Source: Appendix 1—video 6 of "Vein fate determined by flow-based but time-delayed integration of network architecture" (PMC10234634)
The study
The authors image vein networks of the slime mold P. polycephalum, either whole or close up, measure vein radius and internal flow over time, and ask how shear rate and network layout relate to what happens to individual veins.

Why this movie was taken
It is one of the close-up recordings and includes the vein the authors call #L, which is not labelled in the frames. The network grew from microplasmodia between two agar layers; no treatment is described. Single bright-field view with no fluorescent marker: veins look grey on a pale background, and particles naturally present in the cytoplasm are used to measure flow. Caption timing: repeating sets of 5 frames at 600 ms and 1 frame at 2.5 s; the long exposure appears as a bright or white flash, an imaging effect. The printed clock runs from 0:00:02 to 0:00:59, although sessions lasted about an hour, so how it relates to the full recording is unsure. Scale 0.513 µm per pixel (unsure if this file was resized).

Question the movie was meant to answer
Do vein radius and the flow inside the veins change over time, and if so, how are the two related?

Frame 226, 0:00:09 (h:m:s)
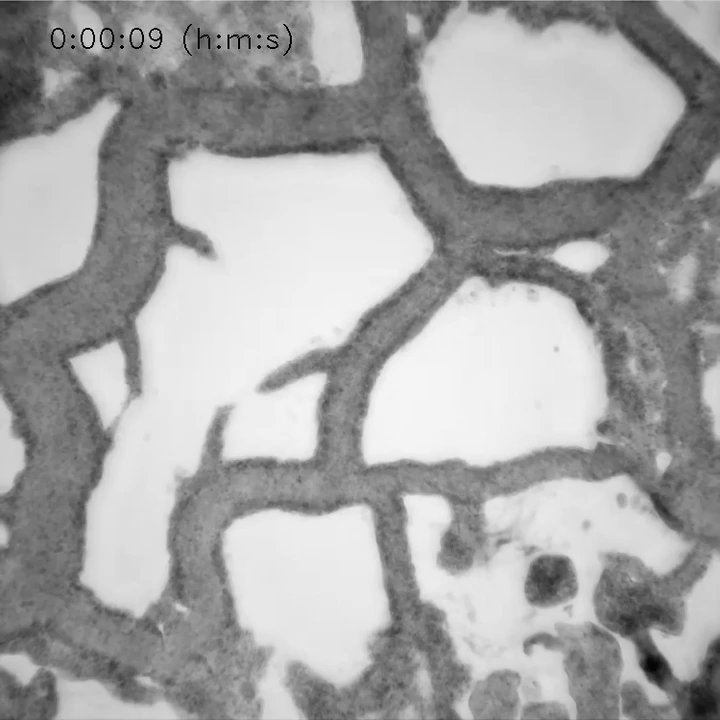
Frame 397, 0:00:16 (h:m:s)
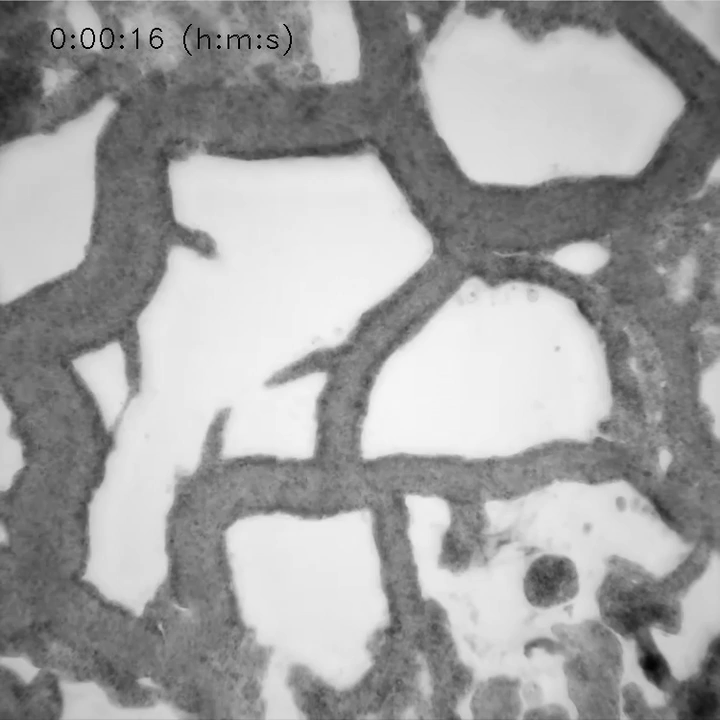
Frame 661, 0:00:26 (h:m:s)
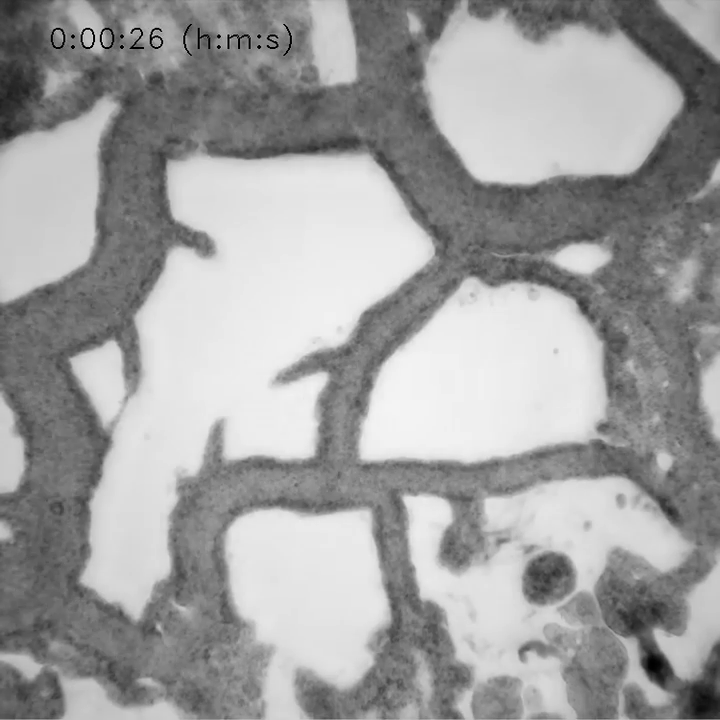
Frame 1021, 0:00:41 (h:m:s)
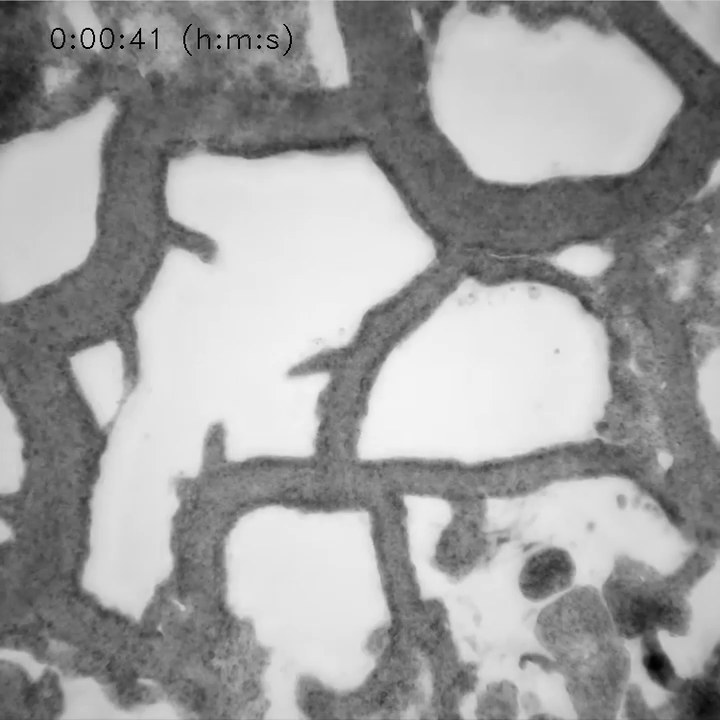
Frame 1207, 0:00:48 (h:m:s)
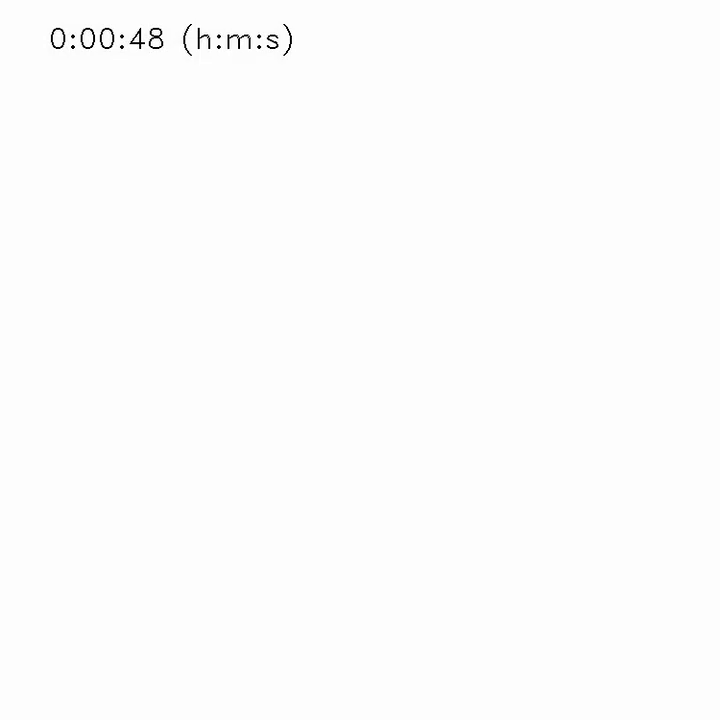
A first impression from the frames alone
Dead ends in the same cell have very different fates: one pair retracts while the spur persists. The side branch and its facing stub shorten progressively after the link fades. Over the same cycles the left trunk's spur fills and empties but keeps its length; the notes place its shortening after about 1:30. All are blind ends, so none should carry steady through-flow. Inference: low shear from lack of flow may be insufficient to set when a dead end is lost. Time since severing, residual wall tension, calibre, or pressure in the parent vein (the spur sits on a broad trunk, the branch on a slimming vein) may set a delay.

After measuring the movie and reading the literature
Slime-mould dead-end branches retract at different times
In one slime-mould network two freshly severed branch ends shrank at once while an older blind spur kept its length for about nine contraction cycles and then shrank too, so these dead ends differed in when they retracted; why they did is untested.

Tests that are missing or came out against come first. Pressure and shear inside the dead ends were not measured, and no cutting experiment exists. A test of whether two ends on one trunk retract in synchrony failed: their onset ranges do not overlap. Parent width predicts length change in only 2 of 4 ends, at the weakest attainable significance. The cause is therefore untested.

What is seen is clear. Blind ends carry no through-flow, yet in this cell they are not lost together. When the thin central link parts (contrast 28 grey levels before frame 200, about 1 after 400), both remnants (2 of 2) shorten steadily, at 34.5±0.9 and 23.3±1.2 px per 1000 frames. The single spur on the left trunk changes by +3.6±2.1 over the same cycles and becomes thicker. Cycle averaging, four thresholds and a debris check argue against phase, threshold and drift artefacts.

The rest of the file softens the title. The spur retracts from frame 1850-2025 onward at about 22 px per 1000 frames. A fourth end on the same trunk loses its thread near frame 1400 and retracts from 2100-2525. Thus 4 of 4 ends retract and the difference lies in timing. One severed end waited about 700 frames and two did not wait, so a fixed delay after severing is unlikely, though the fourth end's quiet phase is not clean at strict thresholds. A wide trunk gives no lasting protection.

Both trunk ends lose about 21 px while the trunk narrows by 15 px (frames 1817-2913), which fits a change in local pressure or volume. But the trunk narrowed by 9 px earlier with no effect on the spur, it later re-widened by 18 px while the fourth end still shrank, and the stub shrank as its parent widened. Initial length is an equally simple factor: the longer ends went first, as the paper's critical radius would favour.

Video 1 repeats the staggering (1 of 5 movies) without a persisting spur; the other four have no suitable ends.

The source paper already states that dangling ends with similar shear and radius suffer radically different fates and assigns this to local pressure (Figure 5A; Appendix 4). It plots only vein #L from this recording. What remains new is a kinetic description of four ends in one specimen, including delayed retraction in two. This is a confirmed, modest new example of a reported phenomenon.

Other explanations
1. Length-to-radius threshold in the paper's equation A4.2 (critical radius rises with length). For: the two initially longer ends shrink first. Against: the spur later shrinks without first becoming clearly longer for its calibre. 25%, compatible with the best explanation.

2. Time since severing. Against as a fixed delay: 2 ends retracted from about the loss of their link (fitted onsets 150 and 100), 1 waited about 700 frames after its thread faded. The spur's age is unknown, and the fourth end's delay is threshold-sensitive. 15%.

3. Release of wall tension on rupture. For: prompt retraction of the two facing ends. Against: it runs steadily for 1200-2100 frames rather than as a recoil, and the spur retracts with no rupture seen. 10%.

4. Wide parent protects its dead ends. Against as lasting protection: 2 of 2 ends on the wide trunk retract later. 5%.

5. Drift, focus, threshold or contraction-phase artefact. Against: cycle averaging, four thresholds, debris check. Under 3%.

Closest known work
Nearest, opened: PMC10234634 (the source). Same: neighbouring dangling ends with different fates, low shear not decisive, pressure proposed, loops parting mid-span. Left as new: tip-length kinetics of 4 dead ends in this recording, the delayed start in 2 of them, and arrest as stumps.

PMC11528663, opened by keyword only: no match for retraction, pruning, dangling or vanishing.

Seen only as search listings, not opened: PMC3419171, PMC3795766, PMC4401640, PMC4401649 (blood-vessel pruning by cell rearrangement, a multicellular analogue); PMC6478327 and PMC8782570 (Physarum flow and contraction).

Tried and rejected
Synchronous onset of spur and fourth end, claimed in my first draft, was tested and came out against. Simple parent-width control was tested and supported in only 2 of 4 pairs, at the weakest attainable p; parametric p values from a check are withdrawn because the series are autocorrelated. Bottleneck threshold between link ends was discarded because the path ran through parent veins and replaced by cross-cuts with an empty control. The debris tracker first missed the dot, repeated; a second, fainter dot could not be tracked. Top-vein width measurement failed, not used. Six literature searches gave no closer paper.

